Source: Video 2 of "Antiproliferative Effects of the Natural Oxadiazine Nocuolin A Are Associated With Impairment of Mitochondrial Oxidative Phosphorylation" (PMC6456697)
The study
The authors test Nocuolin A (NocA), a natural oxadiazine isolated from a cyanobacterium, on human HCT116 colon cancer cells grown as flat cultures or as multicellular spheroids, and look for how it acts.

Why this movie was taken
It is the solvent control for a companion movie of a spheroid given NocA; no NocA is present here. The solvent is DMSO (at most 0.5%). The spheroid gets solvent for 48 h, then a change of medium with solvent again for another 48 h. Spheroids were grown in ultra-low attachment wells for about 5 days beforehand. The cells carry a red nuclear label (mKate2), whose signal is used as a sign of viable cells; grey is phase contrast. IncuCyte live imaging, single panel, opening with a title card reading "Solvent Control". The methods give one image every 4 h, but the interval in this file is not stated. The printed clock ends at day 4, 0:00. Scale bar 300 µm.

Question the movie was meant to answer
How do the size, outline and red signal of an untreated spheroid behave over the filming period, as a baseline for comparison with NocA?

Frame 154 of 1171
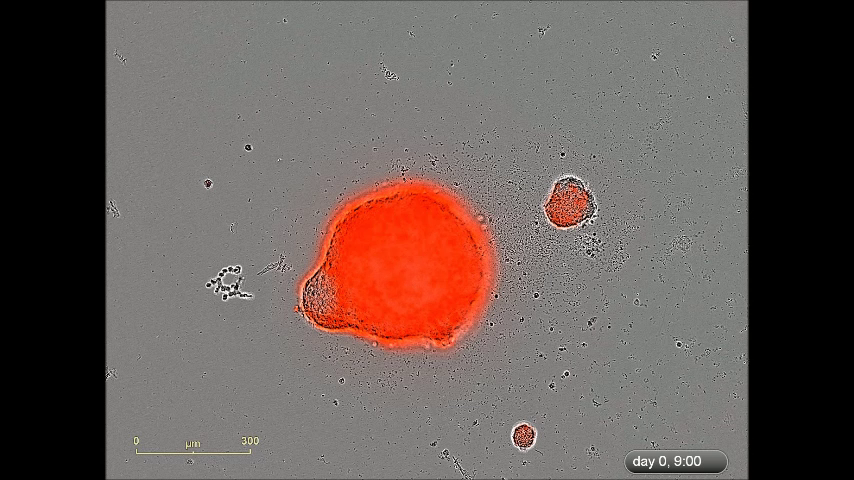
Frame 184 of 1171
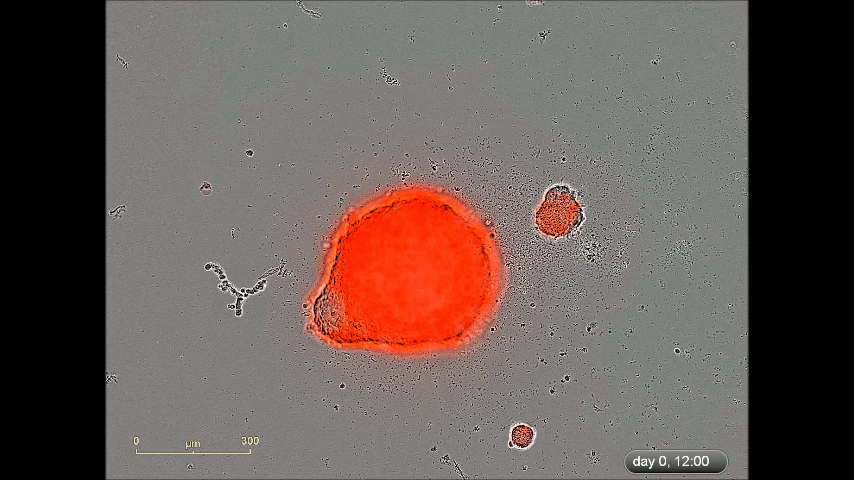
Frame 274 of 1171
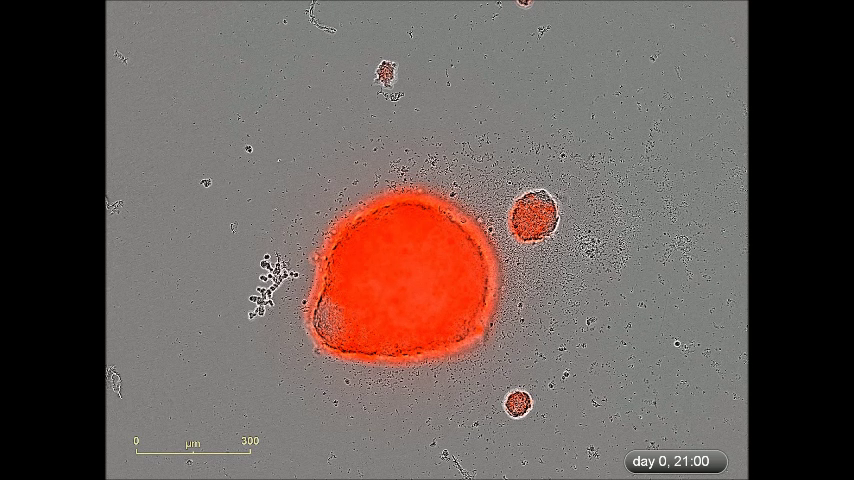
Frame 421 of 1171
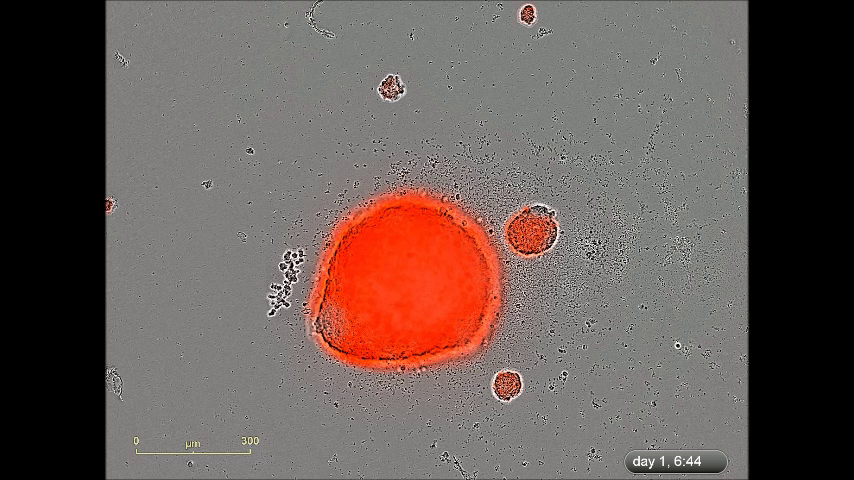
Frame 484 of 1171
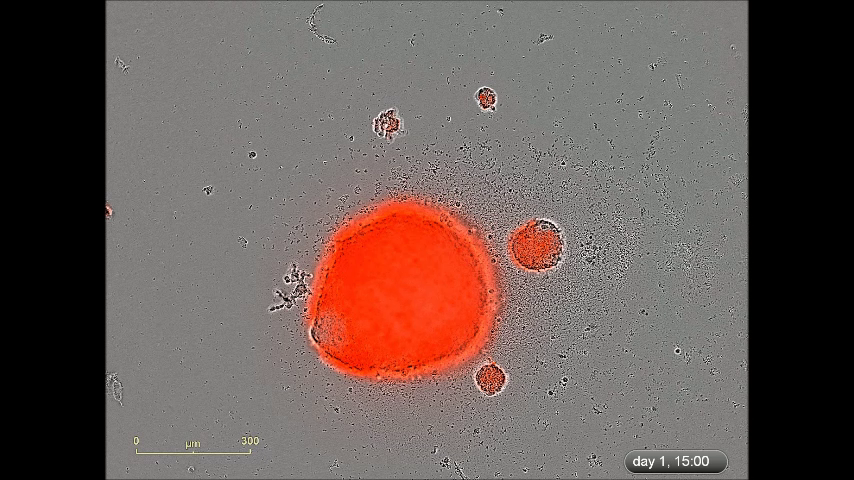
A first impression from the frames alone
Two small aggregates of similar size meet the same rim: one disappears into it within about 2 h, the other stays a ball for about 15 h. Frames: the small day 0 aggregate (roughly 65-70 µm) sits at the lower rim at 6:00 and 6:44 and is no longer separate at 9:00, leaving a blunt corner that then smooths away. The lower satellite (about 87-89 µm) appears to touch at 9 h on day 3 and is still a distinct ball at day 4, 0:00. It had earlier enlarged and kept its label, so simple death is a poor explanation. This size-matched comparison is tighter than the one in the notes. Inference: fusion competence may differ between aggregates (cadherin level, matrix coat, clonal difference) or decline as the spheroid or aggregate surface matures. The strongest rival is that the late aggregate lies under the spheroid's overhang and never really touches it.

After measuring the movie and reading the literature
One cell clump merges; a later one lingers
In one untreated tumour spheroid culture a small cell clump disappeared into the spheroid within hours while a later, larger clump stayed a separate ball at the edge for 15 hours, but the flat view cannot show when, or whether, the later clump really touched the spheroid.

Whether the late clump ever touched the spheroid cannot be settled: this needs a side view, and there is none. What follows rests on one spheroid in one movie.

Small clumps of HCT116 cells sit around the control spheroid, and some join it. The first reader compared two and suggested that the ability to fuse differs between clumps or declines with age.

The first event is real. A 61-65 µm ball stands about 14 µm from the dark spheroid outline at 6:00 and 6:44 on day 0. At 9:00 it is gone, leaving a textured corner that smooths by 12:00. With images hours apart, the change lies somewhere within 2 h 16 min. Fusion is the natural reading; sliding underneath is not excluded.

The second ball also is real and stays discrete from 9:00 on day 3 to the end. But it measures 86-94 µm, about 2.5 to 3 times the volume, so the pair is not size-matched. Its apparent gap shrinks from 22 µm at 9:00 to about zero at 21:00. A test of six edge thresholds keeps that direction but not the date: overlap begins anywhere from 12:00 on day 3 to never. The seam between them also dims, though spreading red glow contributes to both measures. Fifteen hours of contact is therefore not shown.

One other merger helps. A 134 µm satellite joined between 6:44 and 9:00 on day 2, so up to then the spheroid could still fuse, and large size did not prevent it. Simple geometry, which is inference, says that balls on the floor meet a big sphere beneath its overhang, not at its visible edge. The well is U-shaped, so the overlap needed is unknown. Stage jitter shared with floor debris makes co-movement useless as a test of attachment.

Some measurements speak against my reading. The early ball merged without first being seen to overlap, and at the threshold used the late ball was closer than that for six hours without merging. The day 1 satellites that lingered were 40 µm or more away, so they are weak controls. A changed surface, or slow rounding of a larger ball, remains possible.

The NocA movie cannot serve as a repeat. No passage found in the paper mentions fusion; its Figure 1 control has two rim lumps at 0 h and none at 72 h. Satellites that fuse or stay apart are published, as are non-coalescing mature spheroids and the limits of the bottom view. What remains is one HCT116 example with an untested cause.

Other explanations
(1) Real loss of fusion competence after day 2 (matrix coat, cadherin change, clone), about 20%. For: as close as, or closer than, the early ball for at least 6 h with a different outcome; label kept. Against: 1 event; untested by stain or side view; the gap was still closing at the end.
(2) Contact made, rounding slower because the ball is 2.5-3 times larger and lies at the notch left by the day 2 merger, about 20%. For: size, place, dimming seam. Against: the still larger satellite joined within 2 h 16 min.
(3) The early ball slid under the spheroid instead of fusing, about 5%. The textured corner that smooths favours fusion; saturated red hides anything underneath.
(4) Splicing, repeated frames or drift as the cause: rejected.

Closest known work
PMC10419262 (opened): nearest. Satellite DU 145 spheroids around a parent; some drift in and fuse by 10-20 h, others stay independent to 48 h, depending on cell number and parent volume. Same: mixed satellite outcomes in a concave well. Differs: cell line, many wells, no ball held at a rim. Left as new: one HCT116 example of a ball lingering at the edge, cause unknown.
PMC11820107 (opened): side views of DU 145 fusion; neck grows most in the first 3 h; the side profile is hard to predict from the bottom view.
PMC8358442 (opened): young ovarian spheroids coalesce within 24 h; mature ones with a basement-membrane-like coat do not. The age/matrix idea is already in print, in other cells.
PMC7387529 (opened): epithelial spheroids fuse faster than mesenchymal ones; no late lingering ball.
PMC5773514 (opening only): some colon cancer cells stay out of spheroids after losing adhesion molecules.

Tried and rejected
First spheroid-edge thresholds failed: glow swallowed the late ball or the image border was taken as core; those gap, overlap and misseeded satellite numbers are not used. Overlap with the red halo was rejected as a contact measure because the halo spreads with brightness. Co-movement was rejected because stage jitter dominates. My first draft dated closure to the last two images; a check shows that date depends on threshold, so it is withdrawn. Two papers requested by wrong id were irrelevant or not available.

